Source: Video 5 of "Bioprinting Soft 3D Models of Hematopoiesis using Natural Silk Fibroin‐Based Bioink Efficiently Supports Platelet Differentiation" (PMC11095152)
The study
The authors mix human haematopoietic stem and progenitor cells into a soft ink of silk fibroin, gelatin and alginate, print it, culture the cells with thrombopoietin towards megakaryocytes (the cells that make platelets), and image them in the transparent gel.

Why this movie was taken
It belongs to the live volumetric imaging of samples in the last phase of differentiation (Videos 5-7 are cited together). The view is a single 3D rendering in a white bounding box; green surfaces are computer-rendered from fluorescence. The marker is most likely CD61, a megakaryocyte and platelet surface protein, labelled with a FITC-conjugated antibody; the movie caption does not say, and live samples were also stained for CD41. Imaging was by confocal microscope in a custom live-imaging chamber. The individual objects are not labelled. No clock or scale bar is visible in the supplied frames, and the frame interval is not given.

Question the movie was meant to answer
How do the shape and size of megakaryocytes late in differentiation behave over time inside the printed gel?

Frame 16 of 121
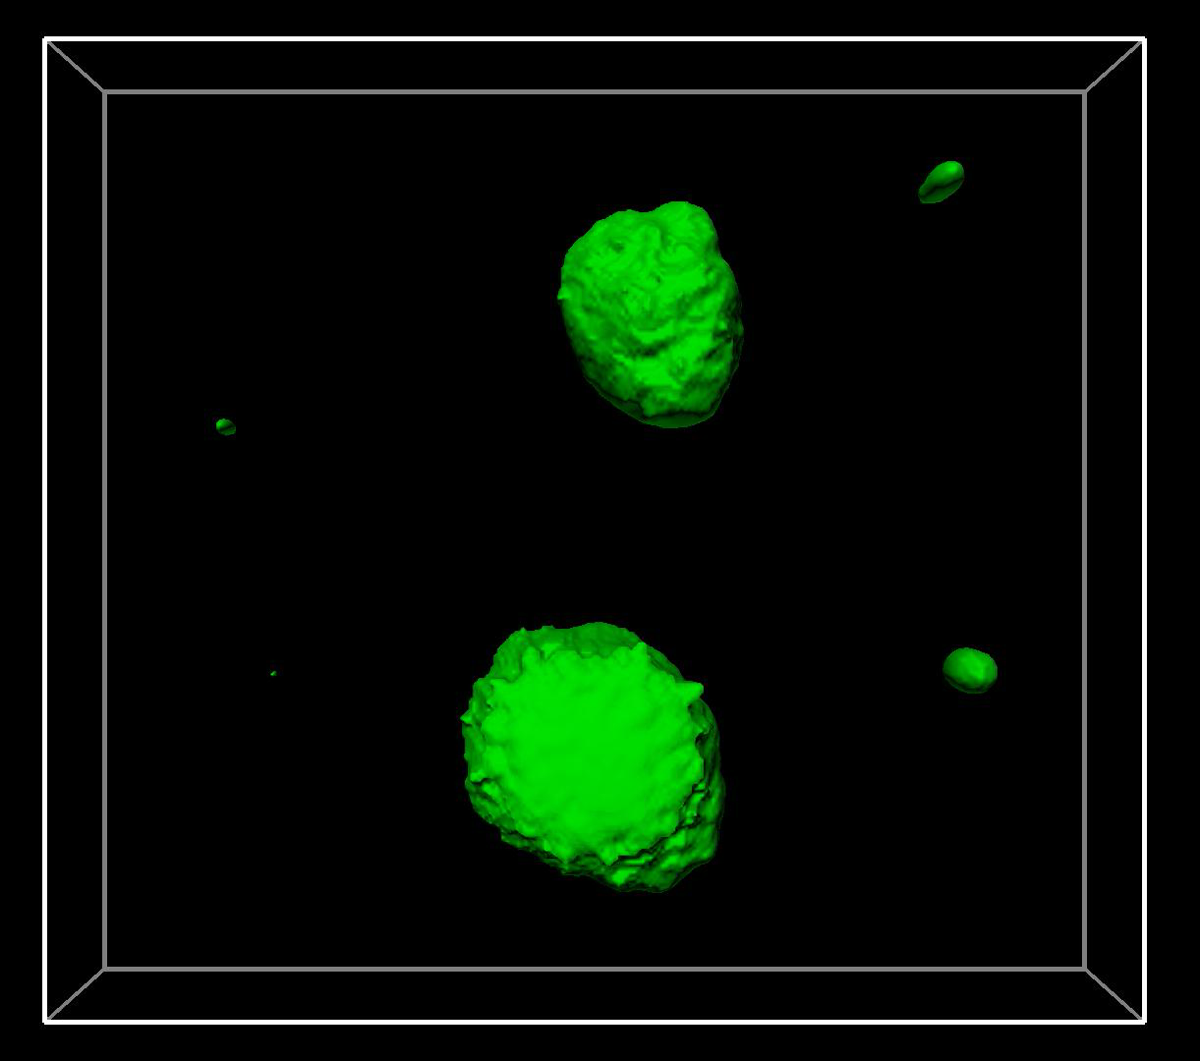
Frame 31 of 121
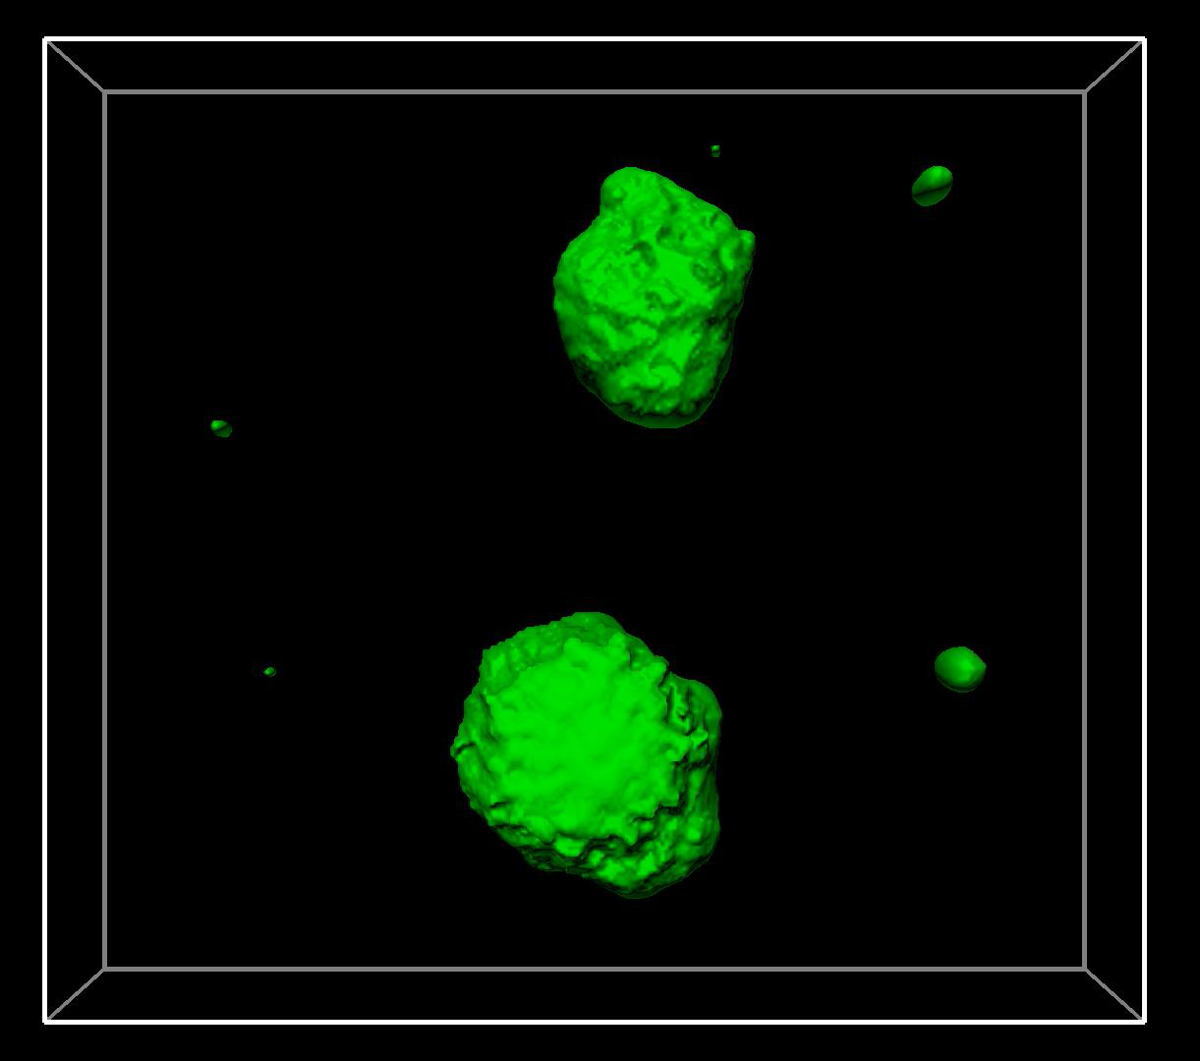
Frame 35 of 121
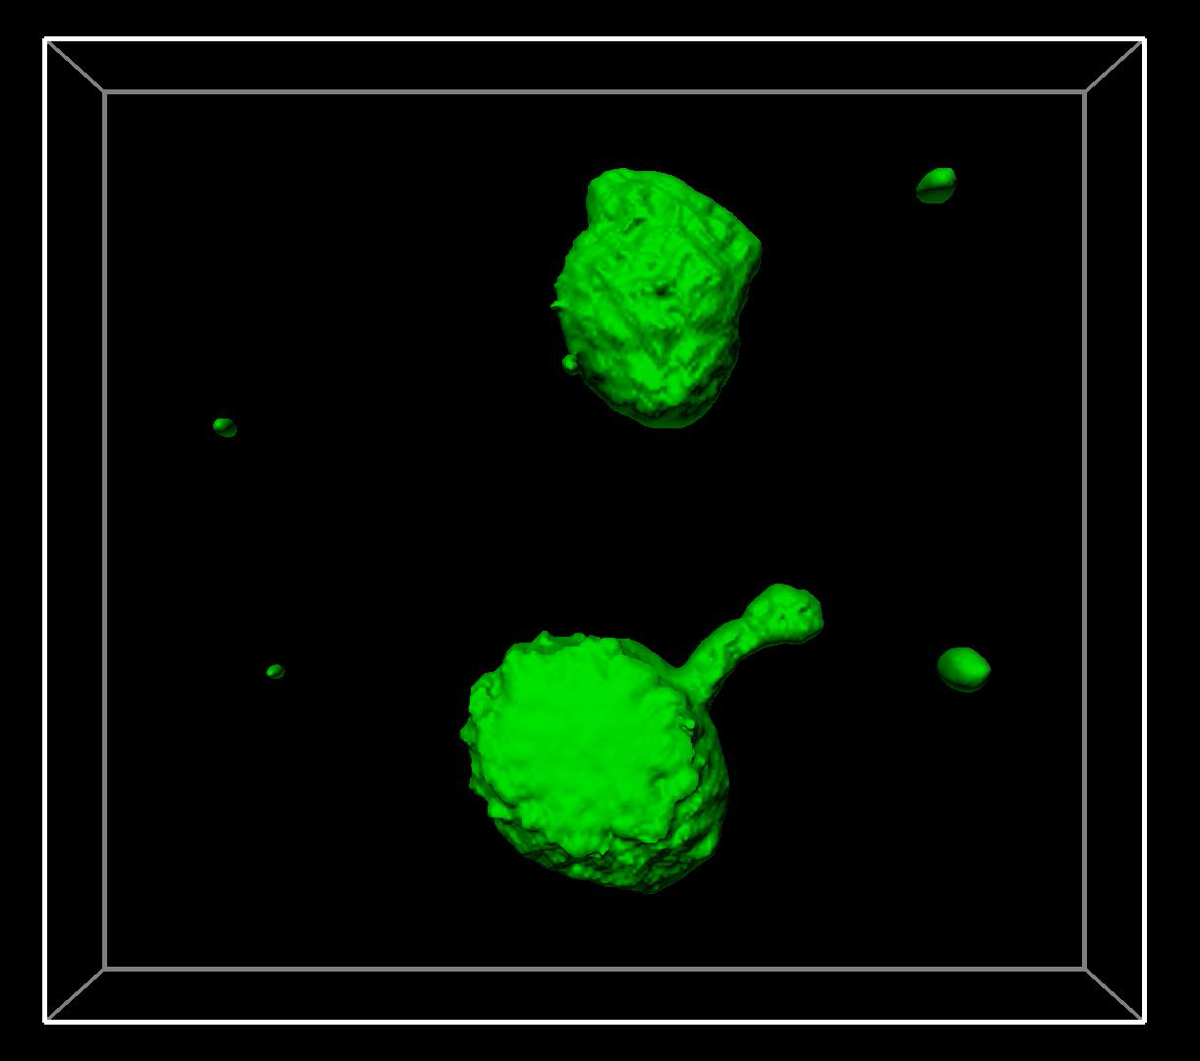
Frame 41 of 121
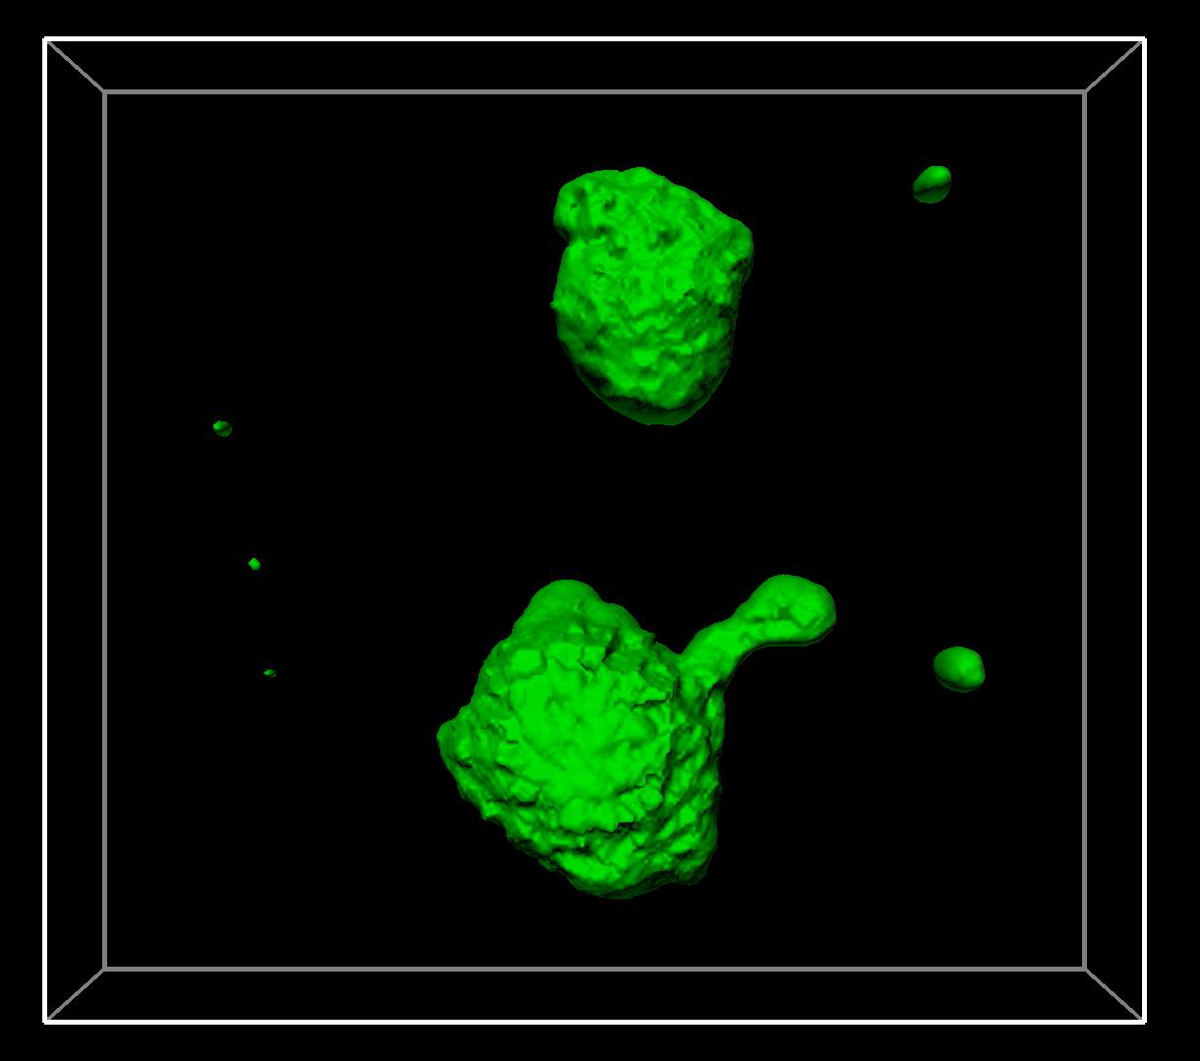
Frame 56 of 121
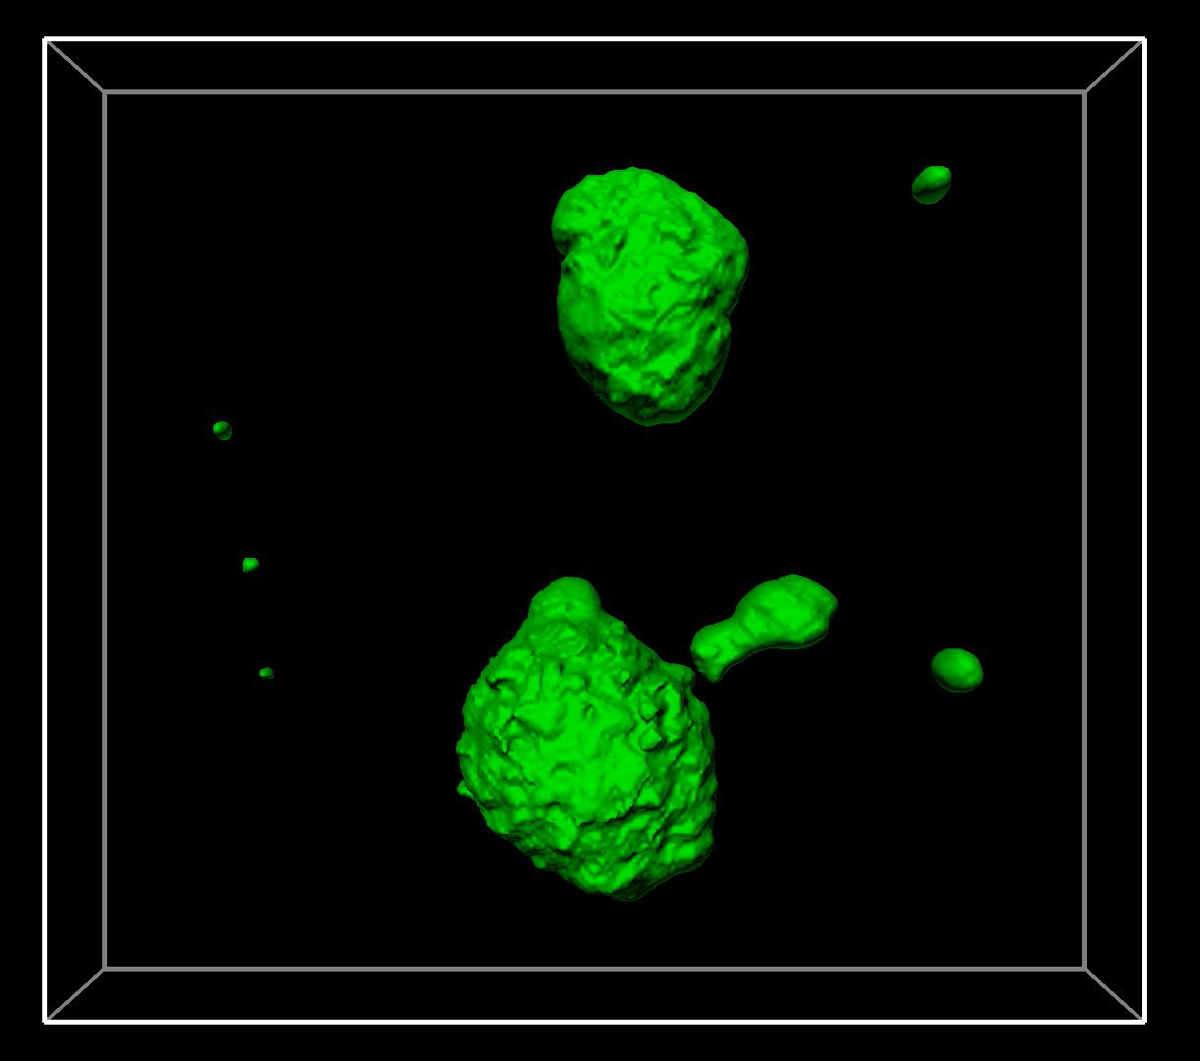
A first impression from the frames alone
A long-lived flank bulge gives way within one frame step to a complete process with a swollen tip. Seen: a rounded bulge sits on this flank through the 20s to about frame 31. By frame 35 it is gone, and a curved shaft with a terminal swelling arises nearby; the process then barely lengthens. Established: proplatelets in culture usually elongate progressively by microtubule sliding and have bulbous tips. Inference: the bulge may be a membrane reservoir that is drawn out quickly, or a process folded against the cell that springs free. Appearing at nearly final length does not look like steady elongation. A swing or depth shift remains possible because the cell's cut face widens in the same step.

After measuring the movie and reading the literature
Platelet-making arm appears almost fully formed
In one human platelet-making cell, a small bump on its side was replaced, between two successive images, by a thick arm already about 86% of its later length, though the unknown time between images means this may be ordinary growth caught too rarely.

What cannot be tested comes first: the frame interval is not given and the raw stacks are not available, so speed, volume and folding are unknown. What follows rests on one event in one of two cells.

A megakaryocyte makes platelets by pushing out arms called proplatelets. Did the arm in this movie grow out, or appear whole? A bulge develops on the right flank from about frame 15 and stands out at 24-34; it is intact in frame 34. One frame later it has gone, and a thick curved arm with a swollen tip stands at its upper edge. The outline advances 130 px against a usual 8. The arm is about 148 px long on first sight, some 86% of the roughly 172 px it reaches after a second step at frame 41. It separates at frame 52, rejoining for one frame at 55.

This is not a movie-wide fault: the neighbour changes by its ordinary amount, debris keeps its spacing within normal steps, and the box does not move. The supplement shows the arm in raw fluorescence, attached and later separate.

Several measurements go against a bulge simply becoming an arm. A lobe on top of the cell also vanishes at frame 35, and more area is lost there than at the bulge; it flickers back at 36 and returns larger at 41. The bulge's projected area is about a third of the arm's. Two other long-lived bulges, one on each cell, never gave an arm. So a bulge does not predict an arm here.

The other time-lapse cell gives no clean repeat. In Video 7 a branched process jumps out at frame 113, but a process had already stood there in frames 65-105, and a dim fragment precedes the jump; other processes of that cell grow over several frames.

The raw panel from before the arm shows a dim flank rim around a dark hole. That fits a curled arm, but a similar gap lies at the cell's base, where none emerges. I judge ordinary elongation within one interval most likely (60%), unfolding 15%, a local swing into depth 12%.

The paper describes elongating plump pseudopodia and shows before and after images, not this switch. Large membrane-fed protrusions and buds are known in mice. I found no open-access report of a proplatelet unfolding from a bulge, but eight keyword searches cannot prove absence. The decisive check is the raw stack at frames 33-36 with time stamps.

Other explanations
1. Process folded against the flank springs free (about 15%). For: the raw 'before' panel shows a dim flank rim around a dark hole, and pits lie between bulge and body at 33-34; the tip is swollen from the start. Against: a similar dark gap lies at the cell's base where no process emerges; no curled shaft is resolved; area is about threefold too small unless folded in depth. 
2. Local swing into the imaged depth (about 12%). For: the near face looks flat, as if clipped, and changes in this step. Against: debris geometry stays within ordinary steps, which excludes only a whole-volume shift; the root is on the flank behind that face. Untested without the stack. 
3. Segmentation or threshold switching (about 10%). For: the top lobe blinks at 36-41, the neck rejoins only at 55, and Video 7 has a dim fragment before its jump. Against: the shaft is about 40 px wide, persists, and is seen in raw fluorescence; the raw 'before' panel shows no process outside the cell, but its frame number is unknown. 
4. Bleb-like ejection or a missing stretch of time (about 3%). The neighbour's ordinary change argues against a long gap but cannot exclude it.

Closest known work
Nearest: PMC11095152 (opened), same cell; reports plump pseudopodia, extrusion and release. Left as new: only the timing detail, one event. 
PMC6211653 (opened, passages): mouse marrow megakaryocytes mostly send out large protrusions, with internal membrane fusing at the leading edge. Same: thick protrusions fed by stored membrane. Differs: in vivo mouse; no one-frame switch in the passages read. 
PMC10572188 (opened, passages): mouse embryo, buds under 10 micrometres and proplatelets as separate release modes. Same: bulges are a known form. Differs: no bulge replaced by a proplatelet in the passages read. 
PMC6194603 (opened, passages): elongation with swellings at growing ends, filmed every 5-15 min in a cell model and mouse megakaryocytes. Same: swollen tips. Differs: flat fibrinogen surface. 
PMC4761988 (abstract only, not opened): anchoring and shear elongate megakaryocytes; flow was not part of the described chamber here.

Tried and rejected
Whole-volume depth jump: not supported by debris geometry. Viewpoint change: box lines identical. Longer gap: neighbour's change is at its median, so not supported. Pure rendering invention: contradicted by raw Figure S3b. 'Only the bulge disappears': wrong, the top lobe goes too. 'Barely lengthens': only until 40; it gains about 16% and thickens at 41. Video 7 as a clean repeat: withdrawn, as a process had stood there before. First segmentation script printed nothing, replaced by a check.

